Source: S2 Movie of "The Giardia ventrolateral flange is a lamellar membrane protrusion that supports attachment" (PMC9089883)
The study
The authors examine the ventrolateral flange of Giardia lamblia trophozoites, a thin, flexible sheet of membrane around the ventro-lateral edge of the cell. They ask which proteins build it, how it behaves over the cell cycle and what it does for the parasite.

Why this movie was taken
To follow the flange in living cells during and after division. It is a single greyscale panel of DIC (transmitted light), with no fluorescent marker shown. Genotype and treatment are not stated for this movie; the study's base strain is WB clone 6. For live imaging of mitotic cells, the methods describe albendazole to enrich for them, washed out before filming, with cells on glass under soft agarose at 37 °C and low oxygen. The first frame is labelled "Start of Cytokinesis". The printed clock runs from 00:00 to 56:83, apparently minutes, with the digits after the colon perhaps decimal. Frame interval not stated; no scale bar is seen in the first and last frames.

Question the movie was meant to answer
How do the flange and the shape of the cell behave during cytokinesis and in the time that follows?

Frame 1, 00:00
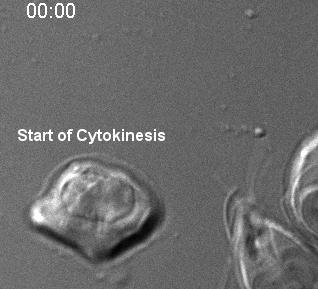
A *Giardia* trophozoite normally lies flat and teardrop-shaped on its host surface, held by the ventral disc, a microtubule suction cup, and driven by eight flagella. Around its ventrolateral edge runs the flange, a thin membrane sheet that this study asks about: what builds it, and what does it do? Division tests the structure, because the parasite must remodel its attachment machinery and give each daughter a complete body edge. In earlier work, *Giardia* divided without a myosin contractile ring, relying on flagellar forces and membrane delivery, while the parental disc was dismantled and two daughter discs were assembled.

The labelled cell is at the start of cytokinesis and is compact and thick: steep DIC shading at its margins indicates a tall body rather than a spread one. Curved contours inside probably belong to nuclei or forming discs, which DIC alone cannot separate. I see no clear furrow or paired daughters yet. A narrow pale rim follows the cell edge, but it could be residual flange or a DIC halo around a tall cell. The partly visible neighbours look flatter, with sweeping arcs that probably mark disc and body margins, including flange. The movie can now show when each daughter flattens and whether its flange grows with that change.

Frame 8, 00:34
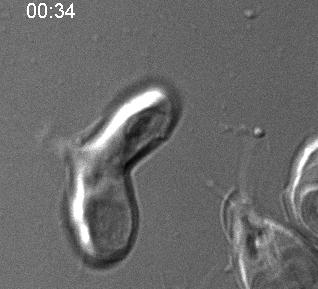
The parasite cleaves in a rush: its body splits from the anterior end and the two halves swing apart, while still joined near the tail. It first swivels so that its flagella-bearing, pointed end, presumably posterior, faces away from its neighbours. A shallow notch appears in the opposite edge between 00:13 and 00:20, between two rounded compartments, and deepens into a sharp cleft. By 00:34 the halves form an open V, each an elongated lobe with its own internal contour, probably nuclei and a daughter disc. On a minutes-and-seconds clock, notch to V takes about 15 to 20 seconds.

Earlier work described the same anterior-to-posterior furrow, with daughters moving in opposite directions and bending of the caudal flagella proposed to drive furrowing [PMC6881465]. The splaying fits that, though DIC cannot show the force itself. At 00:13 and 00:20 a thin contour stands slightly off the front and spans the forming notch; by 00:27 it is no longer distinct. It could be the last of the parental flange, drawn in as the furrow deepens, or a halo around a tall edge. Both lobes stay tall and smooth-edged, with no broad flange on either.

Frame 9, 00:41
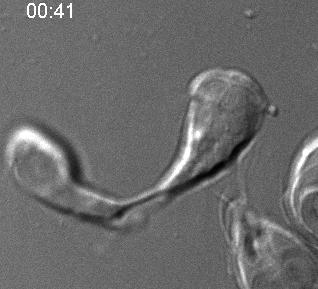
The daughters now pull in nearly opposite directions, drawing their shared posterior into a thin bridge. Over only a few seconds, the open V becomes a long, curved dumbbell with tapered tails meeting in the middle and broad anterior ends outward. This strengthens the reading of tail-to-tail separation: flagella-driven propulsion probably stretches the bridge, as earlier work on *Giardia* showed. At this speed the bridge probably forms mostly by redistributing cytoplasm and existing membrane, with any vesicle delivery invisible here. Faint material beside the bridge may be flagella or loose membrane.

The daughters already differ. The one nearer the neighbours has a broad front with softer shading and clearer internal contours, suggesting that it is beginning to flatten; its sibling remains narrow, with a rounded, tall anterior end. A thin contour follows the flatter daughter's front, but it could be the disc or body margin, so flange outgrowth is not established. The bridge is still continuous, so abscission has not happened.

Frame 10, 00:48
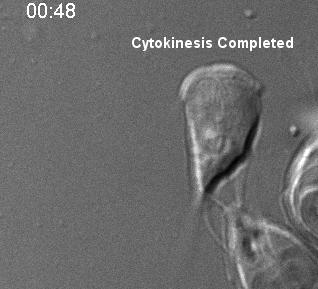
The daughters have separated: the bridge has been cut and the sibling is gone from the field, probably having swum off under its own flagella. Abscission falls within one 7-second interval, which fits flagellar pulling to the breaking point, though final membrane fission is not resolved here. The whole division, from the authors' start mark to their completion mark, takes 48 seconds, close to the 50 seconds reported for *Giardia* cytokinesis [PMC6881465]. The remaining daughter has drawn its stretched rear into a short, pointed tail and straightened, as expected once tension is released and bridge cytoplasm flows back. Faint strands trailing from the tail are probably flagella.

This daughter's front continues to spread. The patchy contour noted earlier is now a smoother crescent, overhanging the body at one shoulder and lying ahead of an internal arc that may be the new disc's edge. It could be early flange or the cell's anterior margin. The flanks still have steep shading and no clear sheet, so the daughter leaves cytokinesis without an obvious complete flange.

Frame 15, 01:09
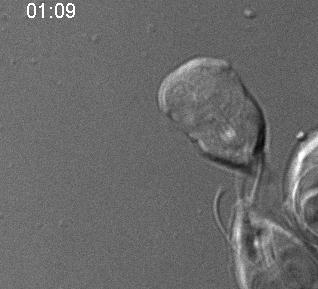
The newborn daughter is recovering its shape while pivoting near its neighbour: its posterior, drawn to a point by the bridge, fills out and becomes blunt. In about 21 seconds the taper shortens and the rear half broadens. Cytoplasm flowing back and cortical relaxation after the pull probably explain this better than growth. Two fine strands reach the daughter's rear, but both rise from the neighbour's posterior, where a similar pair stood before the daughter arrived, so they are probably the neighbour's flagella. The curved strand I had grouped with the daughter's flagella also stays beside the neighbour as the daughter turns, so it probably belongs to the neighbour.

The anterior crescent turns with the cell and still ends at the two shoulders. That favours a real, anchored edge over DIC shading alone, though flange and anterior body margin remain possible. It has not clearly widened or extended along the flanks. A small step appears on one flank, perhaps a flagellar exit or a membrane fold. Shape recovery thus starts within seconds, without obvious completion of the flange.

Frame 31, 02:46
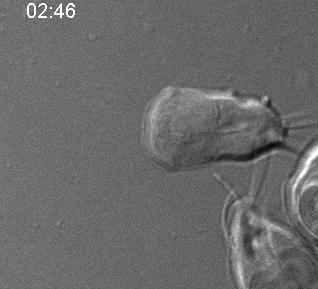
The daughter starts building its flange only after settling into a fixed orientation. It finishes turning by 01:30 and then sways only slightly while its flagella still move, which suggests that the new disc is gripping, though DIC cannot show suction. The authors mark flange regrowth at 01:50. A thin, low-contrast sheet begins to show ahead of the anterior crescent at about 02:11 to 02:18, and by 02:46 it has a distinct outer edge and wraps one front shoulder. The crescent I had considered possible early flange is therefore more likely the disc or body margin, with the flange growing ahead of it.

*Giardia* lacks myosin and the canonical actin-binding proteins, so a classic lamellipodium is unlikely; the flange has been described as a membrane reservoir containing short actin filaments [PMC8552679]. Membrane delivery with assembly of a supporting scaffold is my guess, and unfolding or spreading of stored membrane could also contribute.

The front half is now softly shaded and flatter, while the rear flanks stay steep, without a clear sheet. Regrowth thus appears first at the anterior. Faint lines along the posterior midline probably mark axonemes.

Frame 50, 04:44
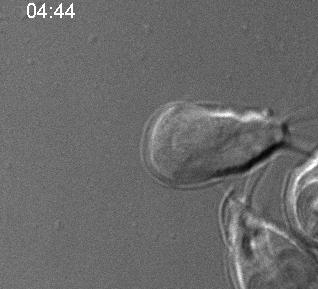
The daughter completes the reach of its flange: the sheet that first wrapped one front shoulder now curves around the whole anterior as a thin outer contour and continues back along both flanks. The gap between its edge and the anterior crescent has widened by roughly a sixth since about 02:50, supporting the reading of the crescent as disc or body margin. Extension along the sides is evident by about 03:55, and the authors mark regrowth complete at 04:30, under three minutes after its marked start. Outward and rearward advance fits continued membrane supply plus scaffold assembly, though DIC shows neither.

The front changes from squared to rounded, perhaps because the new rim and disc are smoothing the margin, while the rear remains steep and tall. The flange therefore rings the front before the whole body flattens. The knob that persists on the rear flank is a small bead, free beside the cell until about 02:04 and stuck to it since, not part of the parasite. The front also swings slightly between 03:27 and 03:55, so my earlier inference of firm disc grip was too strong.

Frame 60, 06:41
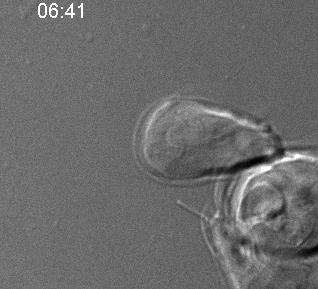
The daughter now works its tail while its front stays put, and its flange still widens a little. At 05:18 the rear third bends sharply to one flank, crowding the membrane on the inner side, then is straight again by 05:32; at 06:14 it is bent the same way once more. Lateral bending of the caudal region is known in *Giardia*, where it steers swimming [PMC8805028], and involves the caudal axoneme complex, which is probably the source here. The anterior barely moves during the first bend, which restores some support for disc grip that the earlier front swing had weakened.

The flange's anterior contour lies about a tenth farther from the crescent by 06:41 than at 04:44. The authors' completion mark may therefore record when the sheet rings the cell rather than when its width stops changing, although flattening of the margin beneath it could also enlarge the gap.

Between 06:14 and 06:41 a neighbour moves up against the daughter's rear, and the daughter turns slightly. Its wavy flank smooths and its front shifts a little forward, perhaps pushed or swimming. Shading at the flanks eases somewhat, possibly an early sign of flattening, though the tail remains steep.

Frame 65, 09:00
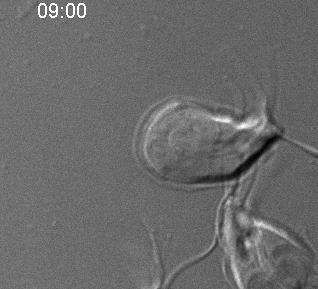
The daughter holds its place on the surface, its flange still spread, while its tail bends again. The neighbour that had crowded its rear is gone by 07:09, yet the daughter neither springs back nor drifts, so disc grip is a better explanation for its position than confinement. Its tail then stays nearly straight, with strands beyond the tip that may not all be its own, until by 09:00 the rear has swung sharply to the flank opposite the remaining neighbour, the same side as before. The inner flank folds while the outer is drawn taut. The front does not travel, but it turns roughly 10 to 15 degrees in the sense opposite to the tail's swing. Such a counter-turn is expected if a force within the tail, probably from the caudal axoneme complex, bends a flexible body whose disc allows a small pivot; a pull on the tail from outside should turn the front the same way as the tail.

The gap between flange edge and anterior crescent is now nearly a fifth wider than at the 04:30 completion mark. Slow further growth fits, though thinning of the body margin would look similar. Steep shading at the rear shows the body has not fully flattened there.

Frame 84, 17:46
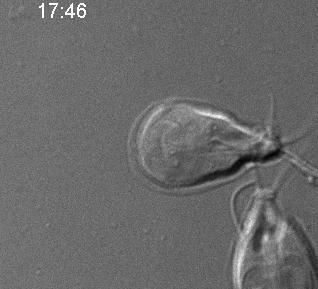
The daughter's flange reaches its greatest anterior width while the tail flexes again and again, and its body refines toward the interphase teardrop. The tail is bent to the same flank at 09:55, from 11:18 to 12:14, at 15:00, 15:55 and 17:19, and is straight or nearly so between these times and at 17:46. Frames now come about 28 seconds apart, too sparse to give a beat rate, but the recurrence suggests intermittent activity, probably of the caudal complex. The front keeps its place and pivots only by small amounts, which fits continued disc grip with some play.

The flange's anterior spacing levels off from about 10 minutes, some 15 to 20 percent above its value at the 04:30 mark, so the sheet has probably reached a stable width. Its lateral rim looks clearer along the rear flank facing the neighbour, although straightening of the tail could expose it.

By 17:46 the rear tapers more smoothly, and lines converging on the tail, probably axonemes, stand out, as does the internal arc. That fits modest thinning of the body, or a focus change; steep shading shows the tail is still tall. The neighbour swings round at 17:19 and its flagella touch the daughter's flank without displacing it much.

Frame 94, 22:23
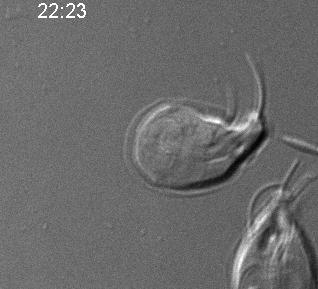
The daughter keeps its flange spread and its front gripped while the tail cycles between straight and bent. The tail is straight through 19:09, bent away from the neighbour at 19:37 and 20:05, straight again at 21:00 and 21:28, then bent much more sharply at 21:56 and 22:23. At 22:23 the fine internal lines, probably axonemes, curve with the tail, which suits a force generated inside it, most likely by the caudal complex. The front hardly travels during the sharp bend but counter-turns by about 10 degrees, a small pivot on the disc that also favours a force from within.

The sharp bend shows how flexible the edge is. The inner flank folds deeply, while a thin contour, probably flange, spans outside the fold; the wavy outer flank is pulled smooth with its rim intact. The anterior flange keeps its spacing, so I see no further growth.

A thick strand beside the tail is left behind when the tail swings away, so it probably belongs to another cell or is material lying on the surface.

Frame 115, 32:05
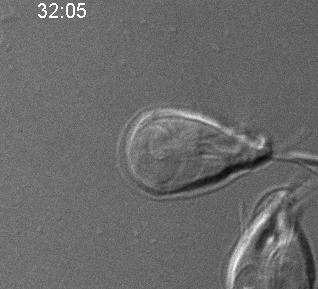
The daughter keeps its new flange through further tail bending, and its interior now resembles an interphase trophozoite more closely. The tail is bent away from the neighbour at 22:23 and 23:46, straight at 25:37 and 27:28, bent again at 28:51 and 30:14, and straight at 32:05, with further bends between these times. That alternation fits intermittent activity of the caudal complex. With each bend the front turns roughly 10 to 20 degrees the opposite way and turns back as the tail straightens, so the disc seems to act as a pivot rather than a rigid anchor. When the tail is straight, the flank facing the neighbour goes wavy and the thin rim follows each undulation; bending pulls both smooth, so the flange behaves as a compliant sheet moving with the body edge.

The anterior flange keeps its spacing, so its width has been stable since about 10 minutes. At 32:05 nested curved contours stand out in the front half, probably disc and axonemes. This suits a thinner body or maturing disc, though a focus change could contribute; the tail remains tall.

The daughter shifts slightly forward. The neighbour shares only about half of this, so drift explains part and a slow creep on the disc probably the rest.

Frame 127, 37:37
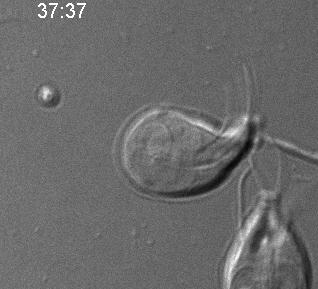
The daughter's tail keeps cycling between straight and bent while its front stays in place and its flange remains spread. It is straight at 33:00, swung away from the neighbour at 33:28 and 33:56, nearly straight by 34:51, bent at 35:19, straight at 36:42 and sharply folded at 37:37, when the front counter-turns by nearly 20 degrees. At 33:56 the tail and its flagella are blurred, so they were probably moving quickly, or had lifted out of focus; caudal flexion in *Giardia* can be dorsal as well as lateral. The neighbour's flagella lie near the tail at 33:00 while it is straight, yet are clear of it when it bends at 33:56, which argues for a force from within, probably the caudal complex, rather than a push.

At 37:37 a fine flagellum leaves the folded flank, probably a posterolateral one. The flange still spans the fold. Its anterior spacing is about 5 percent below its earlier plateau, too small a change to separate slight narrowing from tilt or focus.

The nested internal contours soften again here, so their clarity at 32:05 probably owed more to focus or posture than to maturation.

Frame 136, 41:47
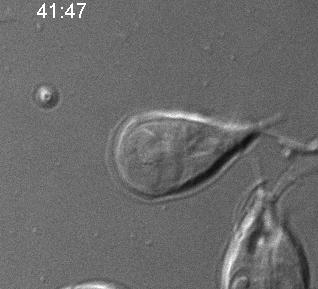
The daughter keeps flexing its tail while holding its flange, and each bend swivels its front a little on the disc. Its tail is bent at 37:37, straight by 38:33, bent at 39:28, straight by 40:24, partly bent at 41:19 and nearly straight at 41:47. The repeated bending still fits the caudal complex, though the sampling is too sparse to show a beat rate.

At 41:19 the front turns about 14 degrees opposite to the tail's swing, and by 41:47, as the tail straightens, it turns back by about as much, carrying the internal arc and probable axonemes with it. The front edge advances no more than the old neighbour shifts, so this is a pivot rather than a slide. The slimmer, longer-tapered teardrop at 41:47 is probably the same change of posture. The anterior flange follows the pivot. Its spacing is about a tenth below its earlier plateau, which could be slight narrowing, tilt or focus, and its rim is fainter along the flank away from the neighbour, which fits tilt or focus better than loss.

The thick strand stays put when the tail swings away at 39:28 and 41:19, supporting its assignment to another cell.

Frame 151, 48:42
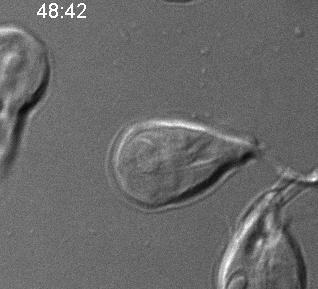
The daughter stays attached and holds its flange through a run of tail bends, even as other trophozoites pass close by. The tail is bent away from the neighbour at 42:14, 43:10, 44:05, and most sharply at 45:28 and 47:19, and is straight or nearly so at 43:37, 45:01, from 45:56 to 46:51, and from 47:47 onward. This is still consistent with intermittent activity of the caudal complex. At 42:14 the front again counter-turns by about 20 degrees and recovers when the tail straightens. At 44:05 fine flagella curve out from the folded flank, probably posterolateral or ventral ones; at 47:47 a straight pair projects from the tail, probably the caudal flagella.

At 48:14 a swimming trophozoite comes right up to the daughter's front; by 48:42 it has gone and the daughter has shifted only slightly, which fits an attached disc.

The anterior flange stays distinct, with spacing close to that at 41:47. Its rim on the flank away from the neighbour, faint at 41:47, stands out at 45:01 and 46:24 and fades again by 48:42, so tilt or focus explains the fading better than loss. The slim teardrop recurs whenever the tail straightens, suggesting posture rather than continuing remodelling.

The thick strand also moves independently of the tail, probably as another cell's flagella.

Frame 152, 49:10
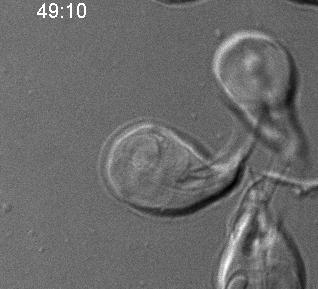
The daughter bends its tail hard again while keeping its front attached and its flange spread. Within 28 seconds the rear swings away from the old neighbour and up against another trophozoite that has just arrived. The newcomer is unlikely to have pushed it, because the bend goes toward that cell; entanglement could add a pull. But a pull should turn the front the same way as the tail, whereas the front turns the opposite way, as in earlier bends without contact. With the fine internal lines, probably axonemes, curving into the tail, a force from the caudal complex remains the better explanation.

The inner flank creases sharply, and a fine curved strand leaves the crease, probably a posterolateral or ventral flagellum. The outer flank is drawn into a smooth arc, with its rim fainter and closer to the body there. The front also edges forward more than the old neighbour's body shifts, which suggests a small slide as well as a pivot on the disc, not release. The anterior flange travels with it at roughly unchanged spacing.

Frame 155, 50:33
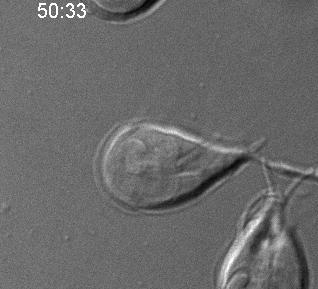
The daughter's tail completes another full cycle, straight by 49:38, bent again by 50:05 and nearly straight by 50:33, while its front stays attached. The second bend settles the question raised by the passing trophozoite: that cell had already left, yet the tail folded the same way with nothing touching it there. Contact and entanglement are therefore unnecessary, and an internal force, probably from the caudal complex, is the better explanation. Bend and recovery each fit within one 28-second interval, so the true motion could be much faster.

The front creeps only slightly forward, which fits a disc that grips but allows small slides. The flange keeps its anterior spacing, and its rim again stands out along the flank facing the old neighbour once the tail straightens, so its faintness at 49:10 was probably postural.

The thick strand stays behind at 50:05, with the old neighbour's flagella reaching it; it may be their bundle or material they are caught on.

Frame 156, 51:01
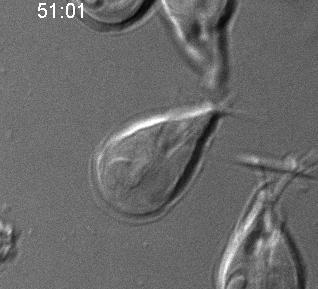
The daughter now turns its whole body in place, unlike the earlier bends, in which the front turned opposite to the tail. Within 28 seconds its long axis rotates by about 40 degrees, nearly half a right angle. The anterior flange, the internal arc and the probable axonemes turn together, while the tail remains nearly straight. The front is displaced little and the old neighbour barely moves, so sample drift cannot explain the rotation. The disc has probably loosened enough to swivel without release, with flagella supplying the torque, though DIC shows neither grip nor force.

Another trophozoite has arrived with its tail close to the daughter's. Because front and rear turn in the same sense, as an outside pull on the tail would make them, flagellar entanglement is a serious alternative here, and a single interval cannot show which came first. The flange keeps roughly its spacing around the reoriented front and along the flank facing the old neighbour, so it survives a turn of the whole cell.

The thick strand stays with the old neighbour's flagella, with its end now clear of the daughter, further evidence that it is not hers.

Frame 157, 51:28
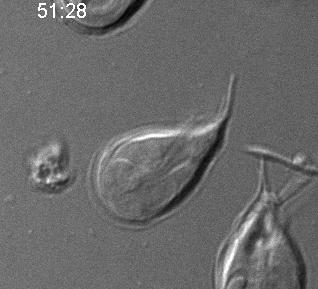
The daughter swings part of the way back after the visiting trophozoite leaves: her front turns by about 15 degrees, recovering over a third of the previous turn. The return could mean that traction from that cell had helped hold her tail over. It could equally be the usual counter-turn of the front, because her tail has started to bend in the same interval. The disc evidently still lets the body pivot, while the front stays in place.

Her tail now curves away from the old neighbour, with a flagellar pair, probably caudal, streaming from the tip. The flagella point where the visitor had been, so a parting pull is possible, but the same-sided bend has occurred without contact and the caudal complex remains the likelier source. Faint strands leave the newly concave flank, probably posterolateral or ventral flagella.

The flange keeps its spacing around the front and now stands clear of the body along the shoulder on the concave side, where it had been hard to separate at 51:01. Bending or a small tilt probably exposes it there; rapid new growth is less likely.

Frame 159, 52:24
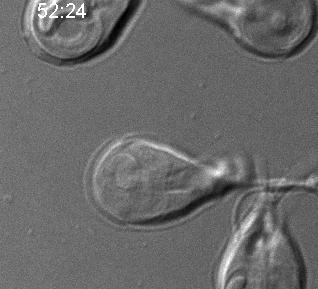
The daughter swivels again, then probably lifts its tail out of the focal plane, all behind a front that hardly travels. By 51:56 its rear has swung toward the old neighbour, and its internal lines, probably axonemes, have turned with it by about a third of a right angle, so this is whole-body rotation rather than tail bending. Together with the partial return at 51:28, it cancels the 51:01 turn. Its tail now meets the thick strand and the old neighbour's flagella; entanglement could have pulled it there, though its own flagella could supply the torque.

At 52:24 the body's outline is still sharp, but the tail looks shortened and blurred. That fits dorsal flexion, probably by the caudal complex, or rapid beating during the exposure.

The flange keeps its anterior spacing and shows distinctly at the shoulder away from the old neighbour, so it stays intact through both movements.

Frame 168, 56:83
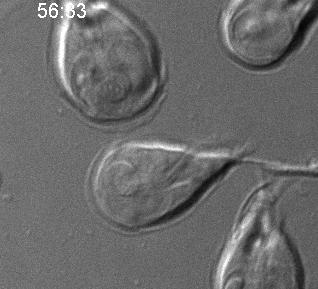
The daughter ends the movie attached, with its rebuilt flange intact and its rear still active. Its tail is sharp again, bent away from the old neighbour, at 52:51 and straight at 53:19, so the blur at 52:24 was a brief lift or fast beat, not lasting retraction. Its rear then swings away from the old neighbour, with the probable axonemes tilting too; by 56:05 they have swung partly back while the tail alone curves, suggesting small disc pivots plus caudal flexion. The tail sometimes meets the thick strand but is well clear of it at 52:51 and 54:42, arguing against a permanent tether.

A broad trophozoite settles front-first beside the daughter without displacing it. Both rims stay distinct, with no visible fusion or collapse.

The flange persists for the 52 minutes after its marked completion. Its anterior spacing is now about a sixth below the plateau of roughly 10 to 30 minutes and close to its value at 04:30. Slow narrowing, a changing tilt or a focus shift could each explain that. The rear stays tall.

The last printed clock looks like 56:83 because a bright cell edge lies behind a digit; even 28-second steps make it 56:33.

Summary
The *Giardia* trophozoite divides quickly, then rebuilds its body edge in stages. From a compact cell at 00:00, it is notched by 00:20, an open V by 00:34 and pulled tail to tail at 00:41; the daughters are separate by 00:48, close to the 50 seconds reported before [PMC6881465]. Flagellar force probably drives this, as earlier work proposed, though DIC cannot measure it. One daughter leaves the field. The other recovers from its stretched shape by 01:09 and largely stops turning by about 01:30.

The authors mark flange regrowth at 01:50. A thin sheet shows ahead of the anterior margin from about 02:15, is distinct by 02:46, reaches along the flanks by 03:55 and is marked complete at 04:30. Its anterior width then rises another 15 to 20 percent by about 10 minutes, holds to about 32 minutes, and is back near its 04:30 value by the end. New membrane plus scaffold assembly is my guess at the mechanism; unfolding of stored membrane is another.

Throughout, the tail repeatedly bends and straightens. The front stays attached but pivots: it turns roughly 10 to 20 degrees opposite to the tail with each measured clear bend, with a larger whole-body swivel of about 40 degrees at 51:01 that is reversed by 51:56. The daughter ends as a teardrop, with a tall rear.

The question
Partly answered. Regrowth after division is clear for one daughter. It leaves cytokinesis without an obvious broad flange (00:48–01:09). The sheet then appears at the front (by 02:46), surrounds the anterior and flanks by 04:44, and persists through 22:23, 49:10 and the last frame. Body shape changes from compact, to V, to dumbbell, to blunt daughter, to flexible teardrop.

The fate of the parental flange is mostly unseen, because the movie starts at cytokinesis. Only a narrow rim is left at 00:00, and a thin contour spanning the notch is gone by 00:27; either could be residual flange or a DIC halo. A morpholino-control division from the same study also furrows with only a narrow rim, and the study's captions tie failed or partial flange retraction to failed or delayed cytokinesis, so retraction before this movie begins is likely. The sibling left, only one division was filmed, and neither function nor building proteins can be judged here.

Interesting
1. The flange appears at the anterior first, after the daughter settles, then extends rearward. Attachment or disc assembly may set where it starts. The order is fairly clear; the link is a guess. Filming a tagged flange protein with a disc marker, and in disc-defective cells, would test it.

2. The flange rings the cell in under three minutes, but its anterior width peaks only at about 10 minutes and later declines by about a sixth. A limited scaffold or membrane supply may set its size. I am confident of the early rise, less so that the late decline is real narrowing rather than tilt or focus. Varying scaffold protein levels, blocking secretion after abscission and photobleaching a flange marker would separate supply from turnover.

3. The tail mostly bends away from the old neighbour, even without contact, while the flange follows the flank and the front counter-turns. That opposite turn argues for a force inside the cell, probably from the caudal complex, rather than a pull on the tail; at 51:01, when front and rear turn together, a pull remains possible. The one-sidedness could be intrinsic handedness or posture, and frames 28 seconds apart leave the bias uncertain. Fast imaging of many isolated daughters, with caudal-complex knockdown, would test this.

